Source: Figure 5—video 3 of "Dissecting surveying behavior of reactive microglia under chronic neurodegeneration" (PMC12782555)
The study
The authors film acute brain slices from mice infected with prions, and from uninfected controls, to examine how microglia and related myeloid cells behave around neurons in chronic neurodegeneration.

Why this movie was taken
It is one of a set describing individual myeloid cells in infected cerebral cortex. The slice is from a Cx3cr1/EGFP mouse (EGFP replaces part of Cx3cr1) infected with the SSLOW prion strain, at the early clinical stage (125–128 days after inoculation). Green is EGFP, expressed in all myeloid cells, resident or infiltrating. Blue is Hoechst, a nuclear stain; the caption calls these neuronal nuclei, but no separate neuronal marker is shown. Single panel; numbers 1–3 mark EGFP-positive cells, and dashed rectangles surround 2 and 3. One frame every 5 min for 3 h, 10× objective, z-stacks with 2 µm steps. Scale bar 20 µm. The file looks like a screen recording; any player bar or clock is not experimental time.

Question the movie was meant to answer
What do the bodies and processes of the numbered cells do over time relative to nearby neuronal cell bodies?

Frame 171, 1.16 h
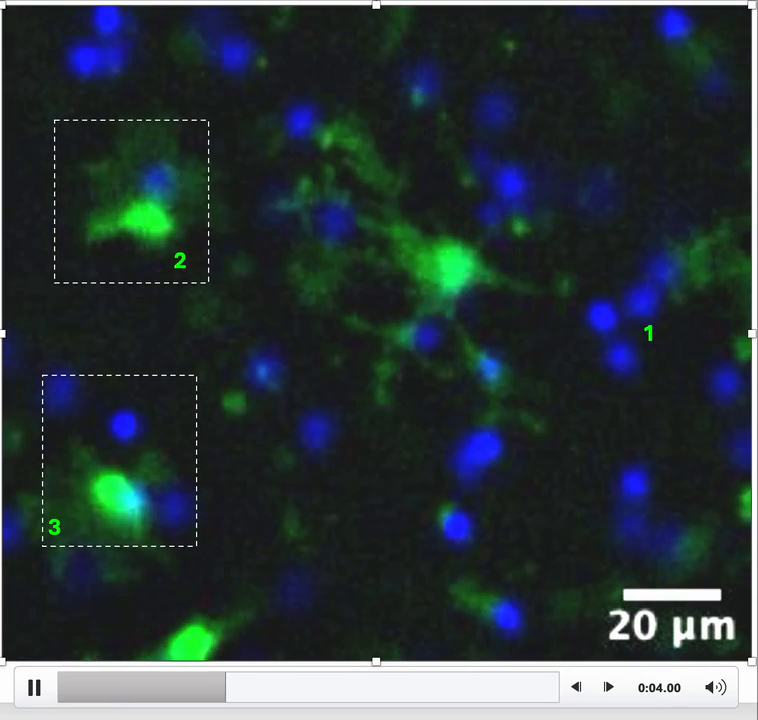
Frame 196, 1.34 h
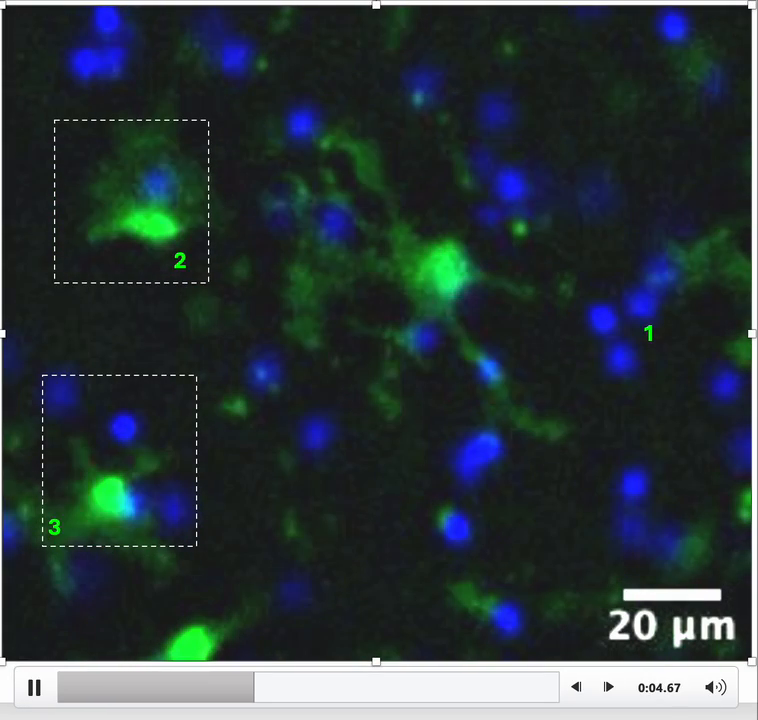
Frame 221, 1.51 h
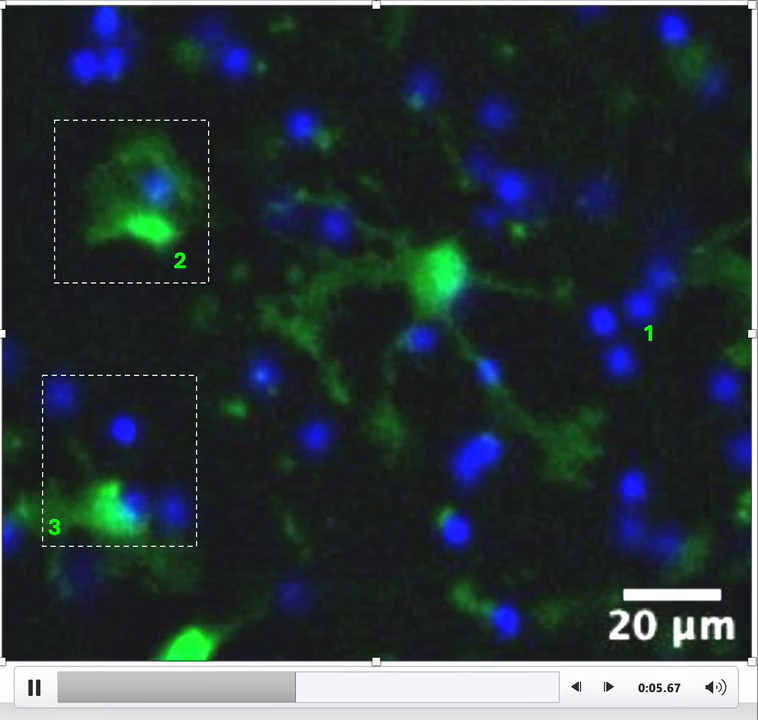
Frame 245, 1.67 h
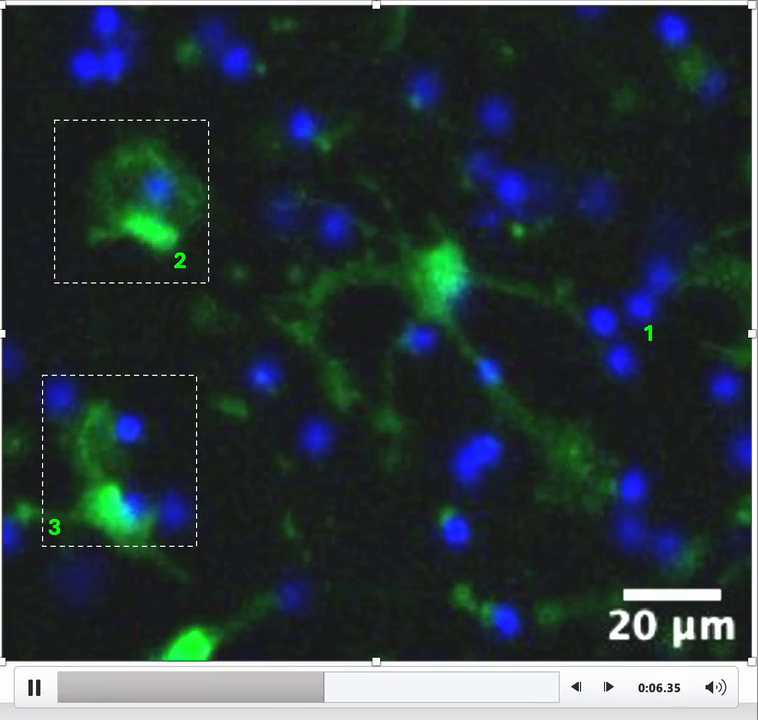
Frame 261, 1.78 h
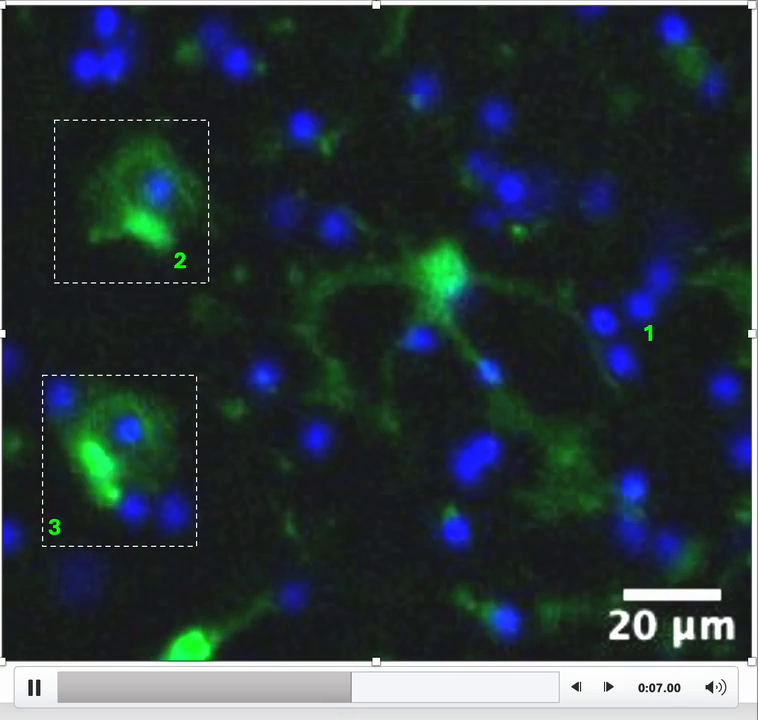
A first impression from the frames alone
All three numbered cells keep a tether toward their starting place after the body relocates. Frames: when cell 2's body jumps to its neighbour (1.03-1.16 h), it leaves a tail whose tip then stays almost fixed, apart from tissue drift, to the end, while the body first sits below the nucleus and then moves round to the top (2.53-2.67 h). The tail thins and nearly loses its visible link but does not recoil. Cell 3 keeps a strand to its first neighbour from 1.78 h, and cell 1 keeps a tail that later regrows to the nuclei it left. The notes treat the tails of cells 1 and 3 separately and do not track cell 2's tail tip. Inference: body movement may proceed around a retained anchor, leaving a route back. Cell 1 does regrow along its tail. Passive retraction fibres or matrix adhesion are the simpler alternative.

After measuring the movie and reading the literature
Moving brain immune cells sometimes leave held tails
When immune cells in prion-infected mouse brain slices shift their body to a new spot, a thin rear tail stayed in place for an hour or more in 4 of the 10 moves I scored, and it did not reliably show where the cell would go next.

Reactive microglia in these slices move in jumps: a process reaches out and the body slides after it. What happens to the end left behind? Some tests could not be run: there is no adhesion marker, raw z-stack or tether cutting, and I did not open the uninfected control. Cause is therefore inferred. The file is a screen recording of 37 images 5 min apart.

The claim that all three numbered cells stay tethered holds for two. Cell 2 is clear. Its body leaves at 55-60 min and later climbs round a nucleus, a net 10 um, while the tail tip moves a net 1.7 um after drift correction. The link thins from 80 to about 50 grey levels over a background near 27. At a higher threshold the tail appears to shorten by about 2 um late and then drops out, so it is fading. No nucleus lies at the tip.

Cell 3 has a strand reaching its first neighbour from 110 min to the end, though bright rim nearby contaminates the measurement at 150-155 min. The authors describe this kind of behaviour in other cells: keeping contact with one neuron while taking on a second.

Cell 1 pulls its early rear in. A bead stays half-way, and for 30 min the bead-tail link is at background. A process then grows past it to the nuclei the cell left, backs off, and reaches them again; the body does not return.

Over the movies I scored 10 relocations by eye in 8 cells. Tails were held about an hour or more in 4, lost within about 30 min or never seen in 4, broken in 1 (cell 1), and cut short by return in 1. The clearest long hold outside this movie, in Fig 4-video 4, kept its tip within about 1.6 um of the neighbouring nucleus's drift for 100 min while the body moved about 36 um; it then released with no return. Bodies returned in 2 of 10 relocations, both in one drug-treated cell, once toward a spike and once without one. After the 4 long holds, return was 0 of 4, three of them limited by the end of the film. A tether did not predict return in this small sample.

The simplest reading is variable, delayed release of the rear, akin to the uropod of cultured microglia and to fibroblast retraction fibres, whose anchored tracks can guide other cells. Cell 1's probing process shows that not every tail is inert. What is left as new is modest: measured tip fixity in two cells and a rough count from example movies. The paper's text, as read, and Figs 4, 5 and 8 do not discuss retained tails. Tracking in 3D over many relocations, with and without tethers, would decide it.

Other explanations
1. A retained anchor that gives a route back: about 8%. Body return followed in 2 of 10 relocations, both in one cell under a P2Y6 blocker (Fig 8-video 2): one toward a rear spike, one with no left tether seen at 65-75 min. After the 4 long holds, return was 0 of 4 (3 of the 4 limited by the end of the film; the fourth released without return). For it: cell 1's process, though not its body, regrows to the nuclei it left. Test needed: return rate with and without a tether in many cells; far too few here.
2. Contact kept with a neuron: about 50% for cell 3 alone; not for cell 2, which has no nucleus at its tip. No neuronal marker in the movie.
3. Another cell or separate debris: under 10% for cell 2, whose tip is continuous in time with the old body; about 30% for cell 1's bead, which is isolated for 30 min. A raw z-stack is needed.
4. Drift, projection or compression artefact: under 5% for cell 2's fixed tip (five reference nuclei). Not excluded for the faintest links (48-51 against 27-28) or for cell 1's gap, where a thin tube could be below detection at 10x in a compressed screen recording.

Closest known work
Nearest: PMC12782555 (source, passages opened): soma translocation, contact kept with a first neuron, back-and-forth movement. Left as new: a measured fixed tail tip in cell 2 and one more cell, and a rough count of held versus lost tails. PMC3423073 (passages opened): cultured migrating rat microglia have a rear uropod where adhesions are disassembled; same rear structure, but in vitro and, in the passages read, no long-held tail. PMC10431708 (passages opened): fibroblasts leave anchored membranous tracks from retraction fibres, a "spatial memory" followed by cancer cells; same idea of a marked route, but different cells and detached tracks. PMC7982483 (passages opened): live-imaging review; the passages returned do not describe retained tails. Search openings only, not opened: PMC11473597 (migrasomes on retraction fibres), PMC3522601 (Schwann cells), PMC7490296 (neurons), PMC8732885 (embryonic microglia). Nine searches, openly licensed papers only.

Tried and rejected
First cell 2 tip tracker locked on the dashed frame at (57,282), discarded. A second, at a higher threshold, showed apparent shortening after 135 min and lost the tip at 170 min. The third, at a lower threshold inside the frame, gave the numbers used; the two are reported together because they differ. In Fig 4-video 4 tracker coordinates after about 105 min are frozen by loss of signal, so only 0-100 min is used for fixity, and release is judged from brightness and images. Rejected: a continuous tether to the start in all three cells (fails in cell 1). My first draft counted 3 of 5 other movies as repeats; counting holds of about an hour or more gives 2 of 5.

